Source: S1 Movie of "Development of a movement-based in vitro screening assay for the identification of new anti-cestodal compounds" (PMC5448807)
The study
The authors use Echinococcus multilocularis protoscoleces (precursors of the anterior part of the adult tapeworm, about 150-350 µm long) as a stand-in for adult worms in drug tests. Protoscoleces are purified from metacestodes, activated for 3 h in 10% DMSO, left overnight and exposed to compounds in culture medium. In the assay, movement is scored as pixels changed between two images 10 s apart.

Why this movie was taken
To let the reader compare live protoscoleces across treatments. Three labelled greyscale light-microscope panels, left to right: DMSO 1% (solvent control), praziquantel (PZQ, the standard anti-tapeworm drug) 10 ppm, and MMV665807 (a Malaria Box compound) 10 ppm. There is no fluorescent marker. The caption also lists albendazole, but no such panel is seen in the first or last frame. A protoscolex has a body and a head with four muscular suckers and a hook-bearing rostellum. Exposure time before filming, frame interval and scale are not stated; there is no clock or scale bar.

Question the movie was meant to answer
How do the movement and shape of protoscoleces compare between solvent and each compound?

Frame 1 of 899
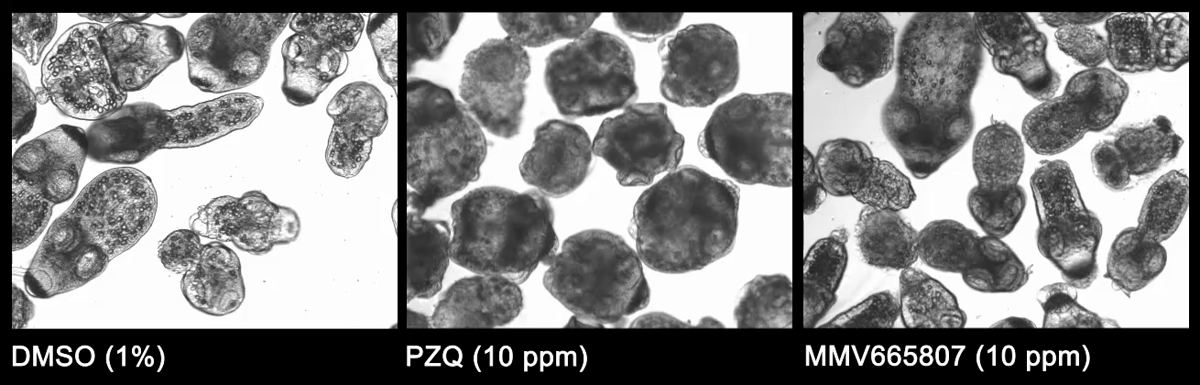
Each protoscolex is a tiny larval tapeworm: a head with four suckers and a hooked rostellum, joined to a short body. It has no gut or skeleton; a syncytial tegument covers thin circular and longitudinal muscle, which works against soft, fluid-filled parenchyma. Circular contraction lengthens the body, longitudinal contraction shortens it, and suckers and rostellum have muscle of their own (PMC3658878). The experiment asks whether each compound disturbs this machinery.

In solvent, many larvae have everted heads and varied shapes, from a long, thin body to a broad sac behind paired suckers. The bodies are translucent enough to show scattered refractile granules, the calcareous corpuscles. In praziquantel, most larvae are compact, rounded and dark, with head and body hardly separable, which suggests sustained contraction, although invaginated heads could look similar. In other work praziquantel kept protoscoleces of this species contracted and opened the TRPM channel of a close relative (PMC10641913); calcium entry through it probably drives the contraction. In MMV665807, most larvae keep an everted head, a waist and a distinct body, so they have not contracted in that way. The compound is a salicylanilide (PMC4788259), and a related one uncouples mitochondria in this parasite (PMC13552948), so energy failure is a reasonable guess.

The surface differs too. Several MMV665807 larvae have a shaggy or loosened tegument, several praziquantel larvae carry lacy blisters, and one of those is pale and ragged. A few control larvae also have blebs, so not all of this need be drug damage.

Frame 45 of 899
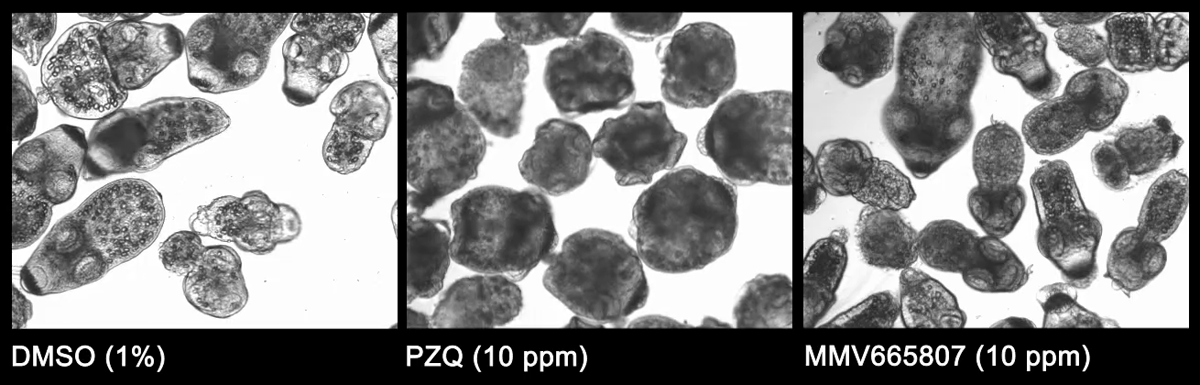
The solvent-treated larvae still have working, coordinated muscle, shown best by the slender one. Its head acts first: the suckers bulge outward, draw in, then bulge again while the body stays long and thin. The body then starts to shorten and, late in the interval, quickly becomes a short, broad wedge as the head turns and exposes the dark rostellar tip. Shortening with widening fits longitudinal muscle contracting as circular muscle yields around nearly incompressible parenchyma, which carries the calcareous corpuscles with it. The sequence suggests that nerves control head and body muscle partly independently. The large larva below swings its hind end gradually aside, perhaps pushed by the bulging head, and another neighbour deepens its waist, so activity is uneven even without drug.

Praziquantel larvae stay compact. One lobed larva's outline shifts slightly, so contraction may hold the overall shape without abolishing all movement. MMV665807 larvae keep their extended shapes with no clear movement, consistent with paralysis without clenching, though a quiet spell this short cannot distinguish paralysis from death.

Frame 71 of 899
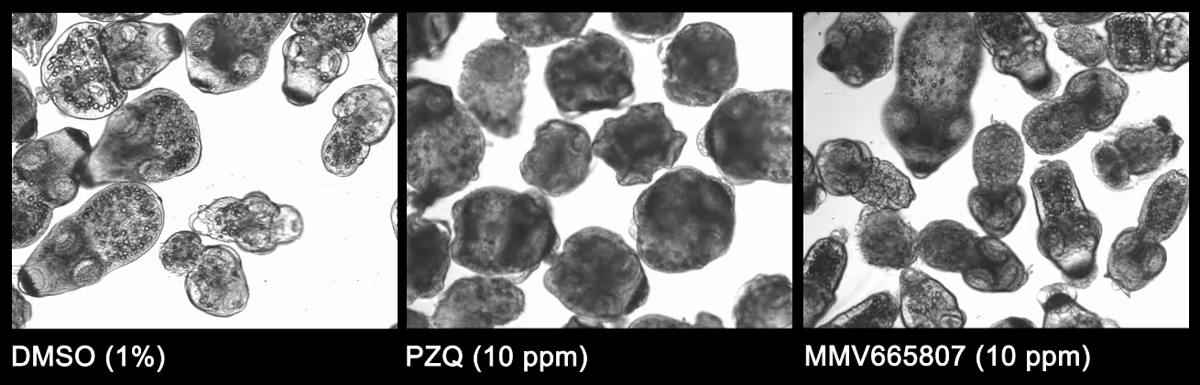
The solvent-treated larva is finishing a whole-body contraction that was only partly done in the last note. Its rostellar tip stays beside its neighbour while the pointed posterior end is drawn toward it, quickly at first and then more slowly, turning the tapered body into a broad, blunt sac. Longitudinal muscle is probably shortening against relaxing circular muscle: the parenchyma is displaced sideways, and the calcareous corpuscles end up packed toward the rear. The dark mass in the head thins out and two suckers come into view, spread to either side, so the head is probably flattening or rotating as the body pulls in. The front stays narrow, which again suggests separate control of head and body. The small, waisted larva nearby also reshapes and narrows, but the large one below barely changes.

Among the praziquantel larvae, the lobed one again makes only slight edge movements, fitting residual activity within a contracted body. MMV665807 larvae still show no clear movement, strengthening the case for paralysis or death.

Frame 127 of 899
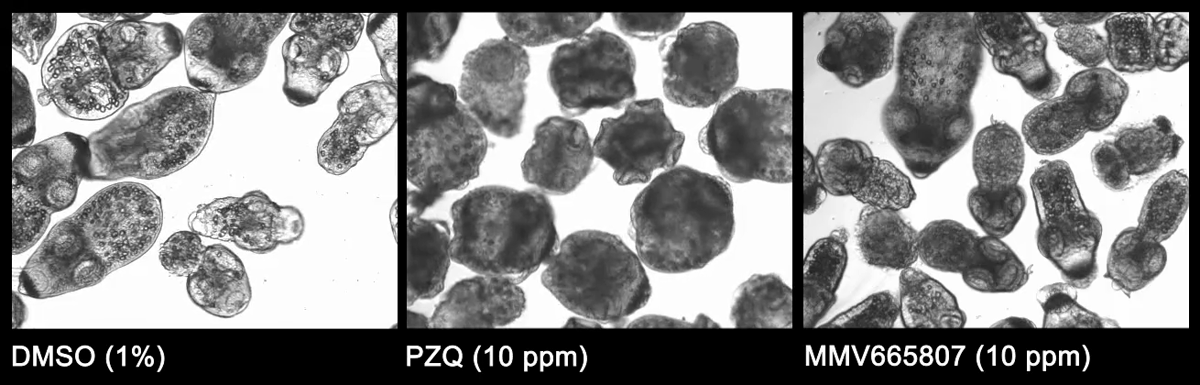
The solvent-treated larva now reverses its whole-body contraction, showing that its muscle relaxes and lengthens as readily as it shortens. The body leads: its blunt rear narrows and pushes back out to a point, probably as circular muscle squeezes the parenchyma and longitudinal muscle yields, and the packed calcareous corpuscles spread out again. Meanwhile the head bunches up, with suckers drawn together around a returning dark mass and a waist forming behind them. The head then stretches in turn, its front drawn out and its suckers carried back and apart, before the waist smooths into one long spindle. Head and body are thus out of phase, supporting separate control. The small waisted larva also lengthens and slims its hind part, while the large one below barely changes.

Praziquantel larvae make only slight edge movements, again clearest in the lobed one, and none lengthens, which fits muscle that cannot fully relax. MMV665807 larvae remain still in their extended shapes.

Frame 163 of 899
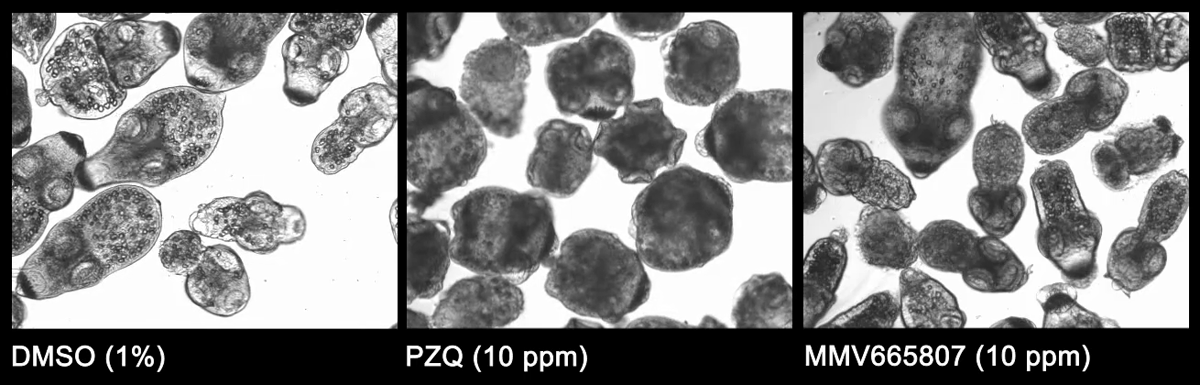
The solvent-treated larva starts another head-and-body cycle without pausing. Its head bunches first: a dark mass gathers between the suckers, which come into view on either side, while the rear narrows and puts out a small posterior point. The suckers then shift and bulge in turn, and late in the interval the front stretches quickly into a narrow neck with the suckers held well back, as the body broadens again behind them. Circular muscle around the head probably squeezes the parenchyma forward while the hind body yields. The large larva below again stays almost still.

Some praziquantel larvae move more than the earlier "slight edge movements" implied. One compact larva pushes a dark, toothed band, almost certainly its hook crown, out to its margin, with a pale zone opening behind it and rounded suckers on either side: a probable partial eversion of the head. A small neighbour becomes more waisted. Their muscle is therefore not locked: sustained tone may limit lengthening, while local contractions persist.

MMV665807 larvae still show no clear movement, widening the contrast between the two compounds.

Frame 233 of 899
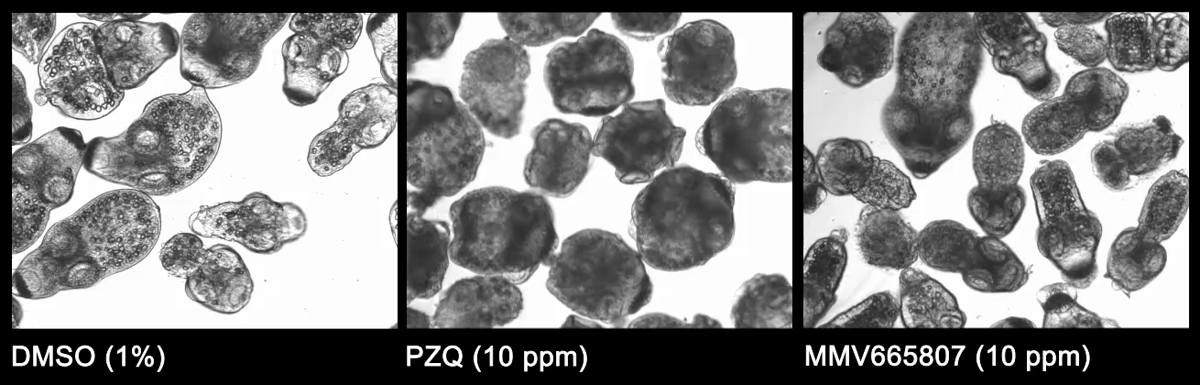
The solvent-treated larva now works its head while its body stays broad, the clearest sign yet that the two are controlled separately. Its extended front first withdraws from the neighbour into a blunt, dark-tipped cone, carrying the suckers forward. It then stretches back to press against the neighbour, with the suckers held behind, and begins to shorten again. Circular and longitudinal muscle in the head probably alternate, while the hind body acts as a reservoir for displaced parenchyma. In a host, such probing could help the suckers and rostellum find a grip. The posterior point also draws out to meet another larva, perhaps by local contraction or adhesion. The large larva below deepens its waist only slightly, enough to show that it is not fully paralysed.

The compact praziquantel larva first pushes its toothed hook crown a little further out, holds it there for much of the interval, and then draws it part of the way back. Its head muscle can therefore hold and reverse a partial eversion although its body does not lengthen. The small larva reshapes around its suckers. MMV665807 larvae remain motionless.

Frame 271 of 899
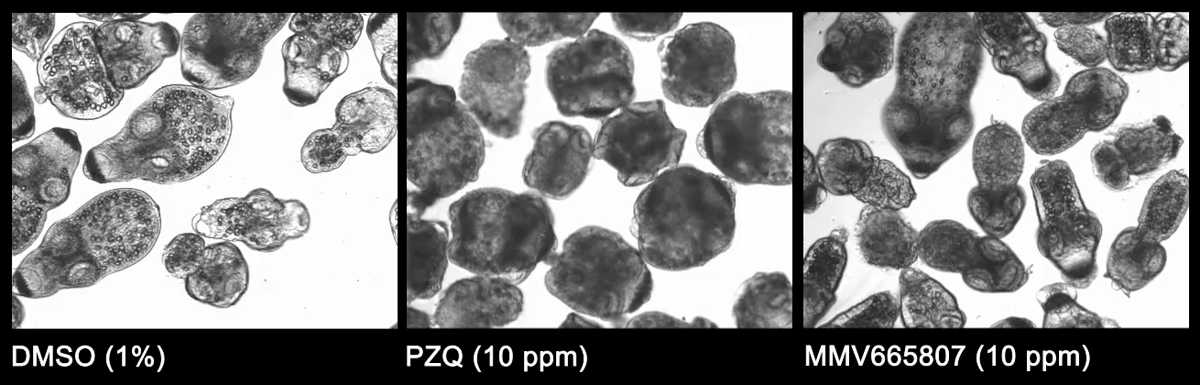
The solvent-treated larva repeats its head probing, but the stroke is now clear: the head shortens and thickens, with the suckers carried forward, then quickly stretches into a narrow neck before slowly drawing back from its neighbour. The dark rostellar band, probably the hooks, stays at the tip throughout while the sucker openings change between round and slit-like, so sucker muscle seems to work separately from the muscle that extends the head. The posterior point comes free from the larva it touched and shortens to a small nub. This suggests adhesion had helped stretch it, though the nub itself persists. The small waisted larva pulls its hind body into a short, rounded knob behind a deep waist, while the large larva below pauses again.

Praziquantel larvae still shift locally: dark, probably rostellar edges become more distinct on a few, but none lengthens, consistent with high tone plus residual contractions. MMV665807 larvae remain motionless, now over many solvent-control cycles, making a brief pause unlikely.

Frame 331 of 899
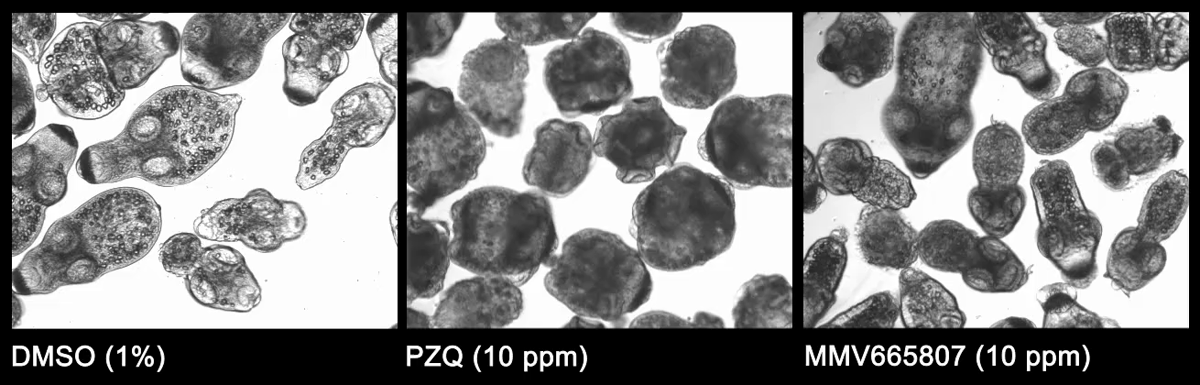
Several solvent-treated larvae are active, each at its own pace, so movement is spread across the control group. The main larva quickly bunches its head, carrying the suckers forward, then stretches it back into a narrow neck and largely holds that pose. During the hold its sucker openings still change from slit-like to round, supporting separate sucker control, though slight rotation could contribute. The small waisted larva reverses its earlier contraction: its rounded hind knob lengthens into a tapered tail and its calcareous corpuscles spread out, probably as circular muscle squeezes while longitudinal muscle yields. Another small larva lengthens its rounded head, bringing suckers into view on both sides, while its hind knob hardly changes. The large larva below is slower: its head narrows a little and its rostellar tip creeps forward, so circular head muscle is probably at work there too.

Praziquantel larvae again move only locally: the lobed one's margin becomes more angular, but none lengthens, as expected if sustained tone limits whole-body extension. MMV665807 larvae remain motionless with heads everted, which still cannot separate paralysis from death.

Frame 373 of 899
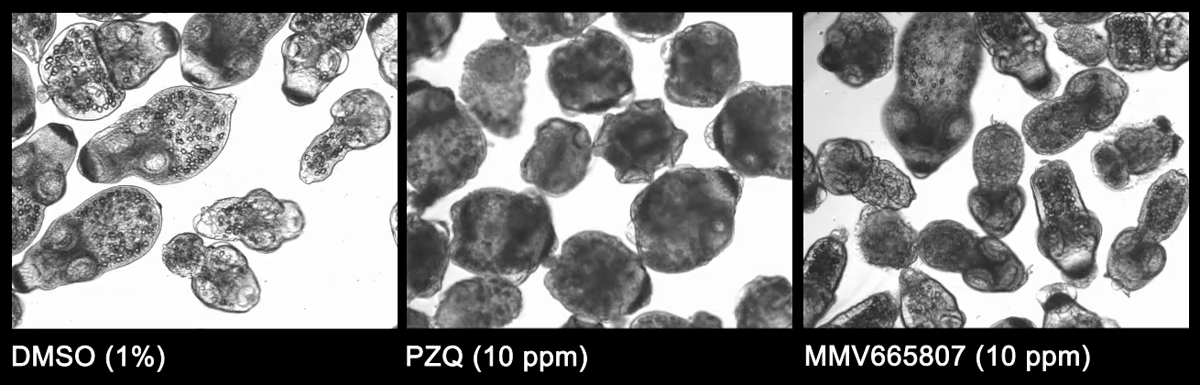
A second praziquantel larva now everts part of its head, showing that the capacity is not confined to the compact one. This large, rounded larva gradually pushes its dark, probably hook-bearing rostellar band outward: a paler zone opens behind the band, and its smooth outline becomes a blunt, angled snout. The larva beside it develops a similar pale zone behind its band. Local muscle probably displaces parenchyma forward in a partial eversion, although some rotation could contribute. The head can extend a little but the body stays rounded, so praziquantel seems to restrict the whole-body stroke more than local head movement.

In solvent, the main larva holds its neck extended while one sucker opening narrows to a slit, then bunches its head late, darkening and shortening it. The small waisted larva draws its tapered hind body into a blunter, narrower knob. MMV665807 larvae still do not move, even at the head, so their inhibition looks more complete than praziquantel's.

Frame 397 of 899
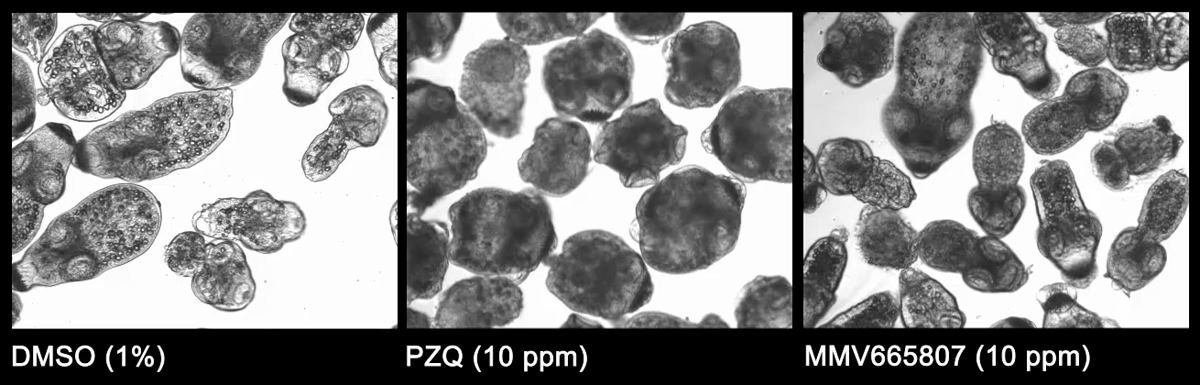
The main solvent-treated larva now lengthens head and body together, where earlier strokes often had them out of phase, so its nerves can apparently couple the two regions as well as run them separately. From its bunched pose, the suckers are carried back and a dark mass gathers between them as the body begins to slim. The broad hind body then narrows steadily, its calcareous corpuscles drawn into a longer column, while the rostellar tip advances late to touch its neighbour. Circular muscle along the whole length is probably squeezing parenchyma forward as longitudinal muscle yields. The large larva below keeps narrowing and slowly extending its head.

In praziquantel, two heads move in opposite directions. The large, rounded larva draws most of its snout back in and is nearly round again. The compact larva that everted its hook crown before does so again, and quickly: late in the interval the toothed band moves out to the margin, with a pale zone and rounded suckers behind it. Head muscle can thus contract and relax in repeated cycles, yet no body makes the solvent larva's full extension.

MMV665807 larvae remain motionless.

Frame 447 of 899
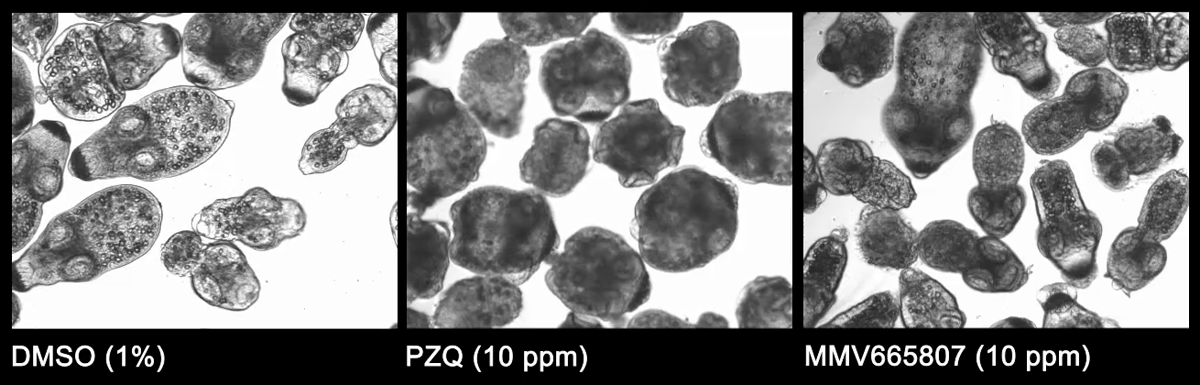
The main solvent-treated larva ends its coordinated extension and begins working its suckers and rostellum. Its tip pulls back from the neighbour early on, while the hind body broadens and a small posterior nub reappears, probably as longitudinal muscle shortens and circular muscle yields. The suckers act separately: one narrows and then opens, while its partner is carried forward, stretches, then bulges into a round cup. By the end both gape and the head holds nearly steady. Each cup's own muscle probably drives this, though some rotation may bring the openings into view. The dark rostellar band now shows a saw-toothed edge, strengthening its identification as the hook crown. The small waisted larva also shortens its hind body into a tapered knob.

In praziquantel, the compact larva pushes its hook crown slightly further out at the start and then holds it there, with the pale zone behind it, to the end of the interval. A head can therefore stay partly everted while the body remains short, which again points to raised body tone rather than general paralysis. MMV665807 larvae, suckers included, remain motionless.

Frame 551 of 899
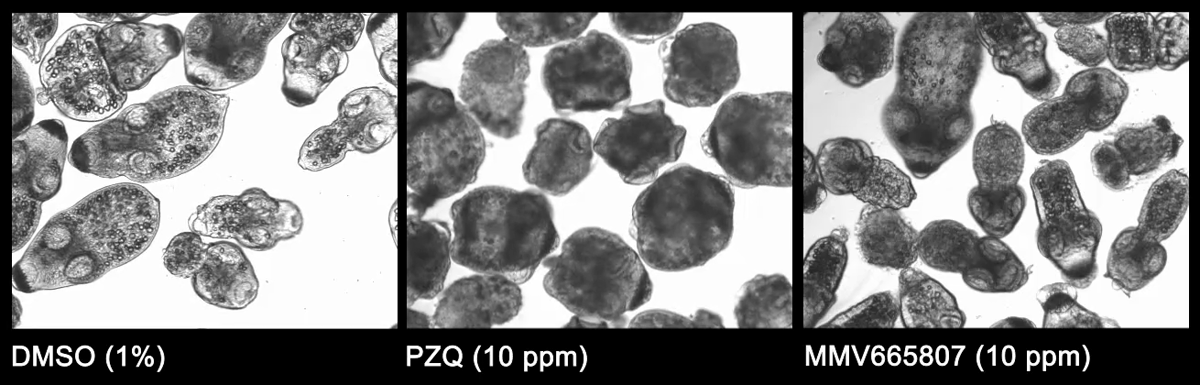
The main solvent-treated larva works its suckers first, then reshapes head and body together. With the rostellar tip held near its neighbour, the two suckers change out of step: one opens while its partner narrows to a slit, then the partner broadens. Each cup's muscle is probably contracting separately, although some rotation could help. Late on, the change is faster. Both suckers shift to the body margins, dark lengthwise streaks, possibly muscle bundles, appear between them, and the hind body slims as its calcareous corpuscles crowd together. The hook-bearing band thickens into a dark cap, probably as the rostellum pulls in or tilts. The small waisted larva lengthens its hind body, then shortens and broadens it as suckers appear on both sides. The large larva below draws its slowly extended head part of the way back.

In praziquantel, the compact larva withdraws its dark rostellar band and pale zone, becoming blunt again. It has now completed a second partial eversion and withdrawal, showing that head muscle still cycles while the body stays rounded. MMV665807 larvae remain motionless, with even their suckers fixed.

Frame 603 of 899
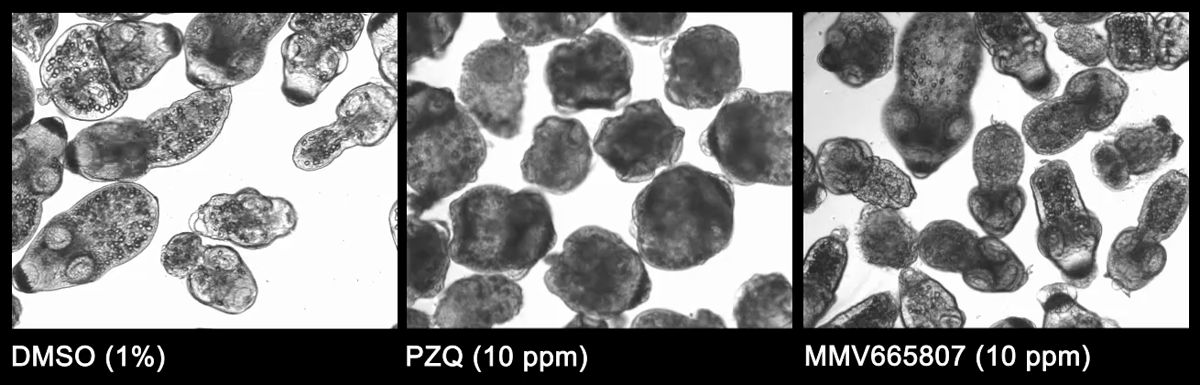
The main solvent-treated larva moves tissue between its head and hind body, ending in the opposite shape to its earlier broad-bodied probing. At first the head works alone. Its tip reaches the neighbour, the dark hook band thins, briefly pales and returns, and the suckers disappear from view one at a time, probably through local contraction plus some rotation. The final change is quick: the head swells into a dark barrel while the hind body narrows and bends behind a sharp waist. Hind circular muscle is probably squeezing soft parenchyma forward as the head wall yields, with longitudinal head muscle bunching. The calcareous corpuscles stay largely behind the waist. The small waisted larva also lengthens and slims its hind body.

In praziquantel, the lobed larva loses some of its angular corners and a small neighbour's sucker outline fades as its margin becomes more lobed, again local activity without whole-body extension. MMV665807 larvae remain motionless, in both head and body.

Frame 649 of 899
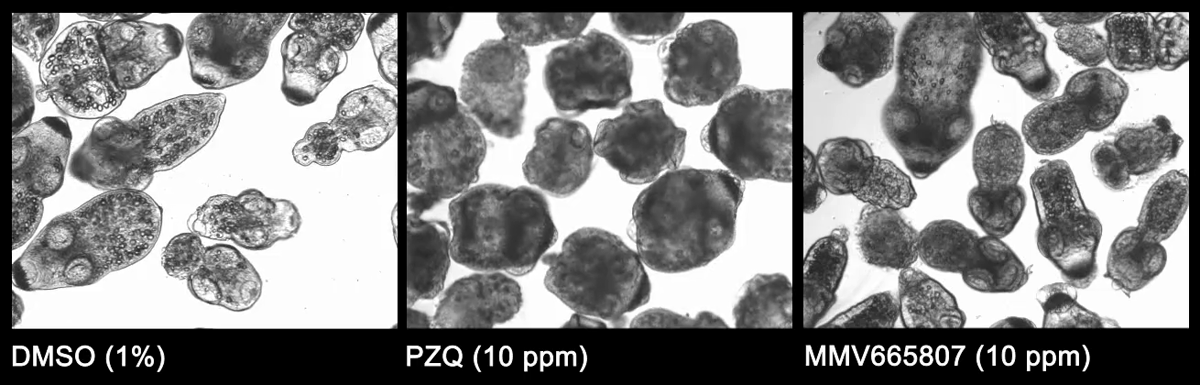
The main solvent-treated larva speeds up its head cycle, going through barrel, spindle and barrel again in one interval, so its muscle alternates quickly between contraction and relaxation. From the barrel, the suckers first bulge beyond the head margin, with another cup visible between them, and the hind body shortens and broadens behind a wrinkled tegument. The waist then smooths into a spindle before the head darkens, bunches, presses on its neighbour and pulls back with suckers bulging again. Wrinkling probably reflects longitudinal muscle shortening faster than the surface can smooth out. The small waisted larva shortens its hind body and pinches off a terminal knob, suggesting a local ring of circular contraction.

In praziquantel, the large rounded larva late in the interval again pushes out its dark, probably hook-bearing cap with a pale zone behind. Its earlier partial eversion was therefore repeatable, though its body still does not lengthen. MMV665807 larvae remain motionless.

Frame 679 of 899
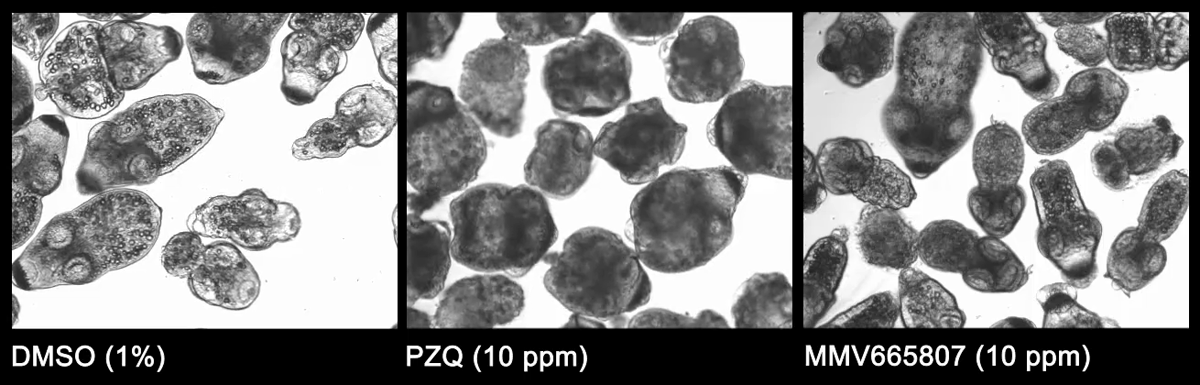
The main solvent-treated larva reverses its barrel-shaped pose, passing tissue from head back to hind body. The head first presses on its neighbour while the hind body slims and stretches to touch another larva. The head then quickly draws back, and the hind body shortens and broadens steadily until the sharp waist disappears and the posterior nub returns. Hind longitudinal muscle is probably shortening as circular muscle yields, letting the parenchyma flow back and the calcareous corpuscles spread sideways. Three sucker cups come into view together and shift against one another, so the head probably also rolls. The larva above, quiet until now, tips or rolls its head so that the separate hooks of its crown come into view. The small waisted larva smooths its pinched-off knob into a tapered tail, supporting a reversible local ring contraction.

In praziquantel, the large rounded larva extends its partial eversion: the pale zone widens and its dark cap now sits on an angled snout, while its body stays rounded. MMV665807 larvae remain motionless.

